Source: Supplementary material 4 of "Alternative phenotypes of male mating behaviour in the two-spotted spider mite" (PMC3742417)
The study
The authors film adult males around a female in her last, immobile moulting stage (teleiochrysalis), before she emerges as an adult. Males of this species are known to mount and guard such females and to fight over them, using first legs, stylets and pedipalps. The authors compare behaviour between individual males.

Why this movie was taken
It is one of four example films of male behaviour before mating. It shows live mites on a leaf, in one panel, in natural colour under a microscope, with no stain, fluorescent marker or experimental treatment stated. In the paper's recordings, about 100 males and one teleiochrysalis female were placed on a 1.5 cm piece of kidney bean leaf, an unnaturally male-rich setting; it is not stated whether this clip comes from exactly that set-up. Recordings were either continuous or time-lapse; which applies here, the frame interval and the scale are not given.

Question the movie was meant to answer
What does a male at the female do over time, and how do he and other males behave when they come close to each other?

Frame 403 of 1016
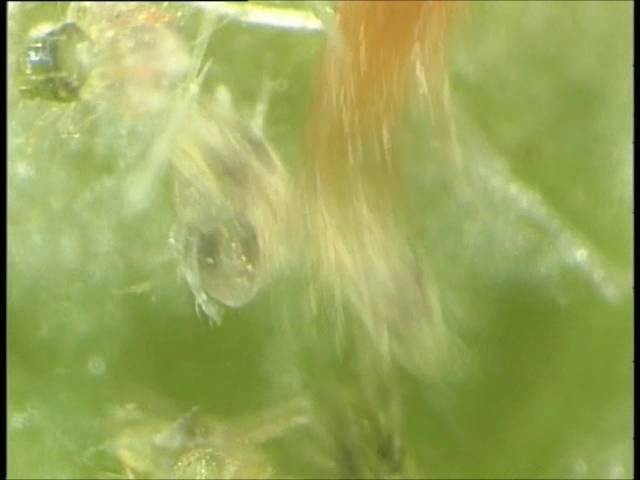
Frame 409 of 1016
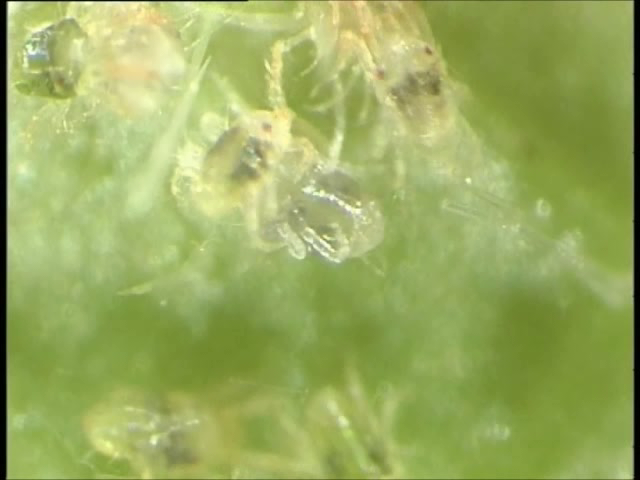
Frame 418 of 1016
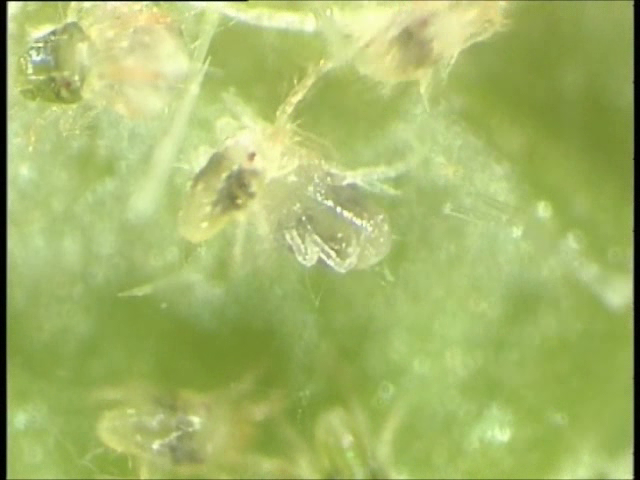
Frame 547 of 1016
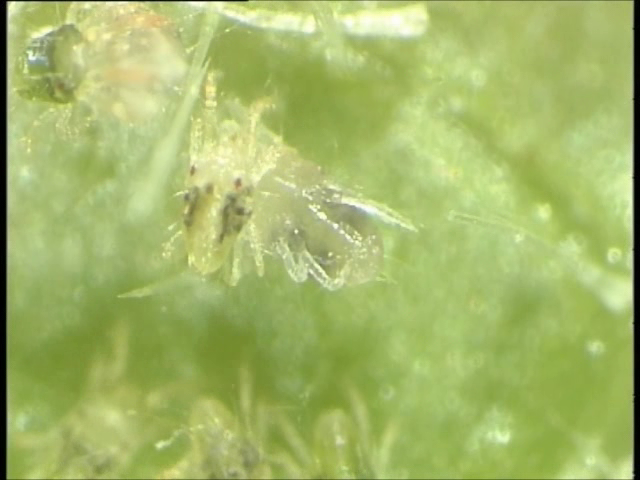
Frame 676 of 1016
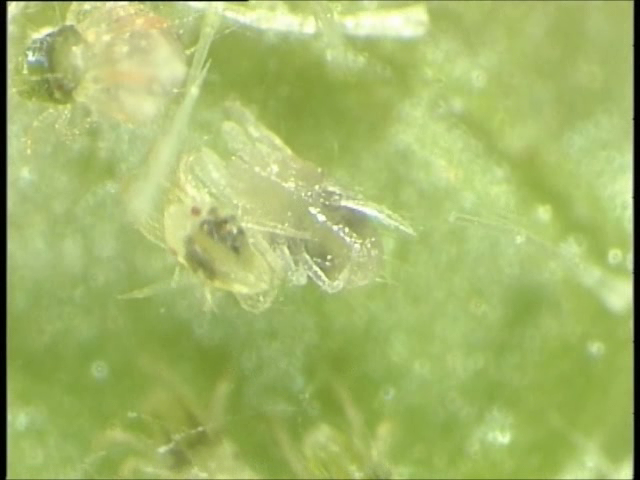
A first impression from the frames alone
The male after the brush may not be the original guard. Seen: up to 377 the guard looks pale, with one obvious dark patch close behind the eyes, a pale hind body and whitish-yellow legs draped on the female. From about 409 the male on her has two broad dark gut patches, a yellower body and orange-tinged forelegs. In nearly the same posture at 841-1015, the forelegs over her rear still have orange tips. At 403-406 the bristles sweep across the flank where the guard lay, and one mite ends in the bristles while another is on her front. Inference: the brush could have picked up the guard and left the carried male behind. This would turn 'guard defends' into an experimental takeover, with the newcomer raising a foreleg at the displaced owner and then adopting the same guarding pose. Alternatives are a changed body tilt that exposes both gut lobes, and changed focus or lighting after the sweep. The background and frames do not settle identity.

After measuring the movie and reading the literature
The guard was probably not swapped by the brush
A spider-mite male guarding a female looks different after a brush touches the pair, but his two separate dark gut patches fit the original guard better than they fit the male stuck on the brush, who shows one joined dark band, so a swap in this single event is unlikely though not excluded.

The decisive test failed first: neither male can be followed through contact. Frame 403 is blurred and alternate frames were not decoded. What follows is indirect evidence on one event, in the only one of four movies that shows a brush.

The movie shows the authors' disturbance test, in which a second male is fixed on a wet brush and made to touch the guard (Methods). At 401 the carried male is visible, with one eye and a dark transverse band, head toward the shaft. At 405-413 a mite lies in the bristles the same way round with a dark band behind the eyes, while another sits on the female's front.

The first reader saw a real change in appearance, but the guard does not have one dark patch. He lies rolled on his side with a near-side patch, a far-side streak and pale dorsum between, in 3 of 3 enlarged frames. The brightness of the gap relative to the lobes separates the mites: guard about 1.33, brush mite 1.05-1.14, later male 1.48-1.59. Following the same points, separate lobes held in 58 of 59 usable guard frames and in 39 of 39 usable later frames, though many early post-brush frames were unusable. Moving the brush mite's points raised it above 1.27 in 1 of 243 placements. A swap predicts that the mite in the bristles would have the guard's separate lobes; in none of the three frames does it.

Several results count against me. Guard and later male are not identical: 1.33 against 1.45-1.51, even in a similar pose. Leg colour shifts slightly. By peak brightness, brush frame 413 comes close to the guard. Two-lobed mites are common on this leaf, so the likeness of guard and later male is weak. Bristles may merge the brush mite's lobes. I lowered my confidence accordingly.

The foreleg-colour argument gives no like-for-like test, because forelegs are not clearly visible before the sweep. Lighting changes are small.

The best account, inferred, is that the brush turned the pair, the guard stayed, and tilt changed his look: about 80%. A swap keeps about 11%, a third male 6%, a later exchange 3%.

Both source figures and all movies were opened; none settles identity, and the text does not raise it. If he is the same male, this 'undisturbed' example does leave his place and face another mite near 717; that some males change tactic is already cited in a later paper.

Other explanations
1. Swap: the brush takes the guard and leaves the carried male. For: the brush strikes the pair, blur hides the moment, and the later male's gap ratio and patch outline are not identical to the guard's. Against: the band is already on the carried mite at 401; the brush mite is unlike the guard in 3 of 3 frames; the guard would have to land in the carried male's place and orientation between 401 and 405. About 11%.

2. A third male took the female in an unseen interval or splice. For: large change at 401-403, undecoded frames, other two-lobed mites nearby. Against: only two mites are seen at the contact site in 401-405. About 6%.

3. Exchange later, in the 15x part (677-793). For: large movements between sampled frames. Against: a two-lobed male is present in nearly every frame shown, and the dark visitor at 783-793 looks different and leaves. About 3%; it would affect only the late comparison.

Lighting or focus alone: not an identity rival. The reference mite changes only about 7%, while the pose clearly changes.

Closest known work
Nearest: PMC3742417, the source (text opened): the same brush test with a wet-fixed male. It does not discuss a swap. What is left as new is only a caution about identity in this one clip.

PMC5513254 (opened at matching passages): same disturbance test; old males paint-marked; takeover of young males' positions scored; cites Sato et al. 2014 that some males change tactic. Differs: takeover by free rivals, not by the brush.

PMC10391926 (opened at matching passages): takeover and displacement named as guarding risks; no identity question in the passages read.

PMC6894581 and PMC7693151 (search openings only; not opened): conditional fighting and sneaking.

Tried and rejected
Continuous tracking through contact: impossible (blur at 403, odd frames only). Body length: guard rolled and foreshortened, so not decisive. Foreleg colour: forelegs not clearly visible before the sweep, so no like-for-like test. Patch length along the body: overlaps between mites. Two-lobed pattern as an individual mark: rejected, since other mites share it. Automatic following of the brush mite: template match only 0.50-0.71 outside its reference frame, so 401, 409 and 413 placed by hand are the main evidence. A control for roll and for overlying bristles in a known individual was not possible.

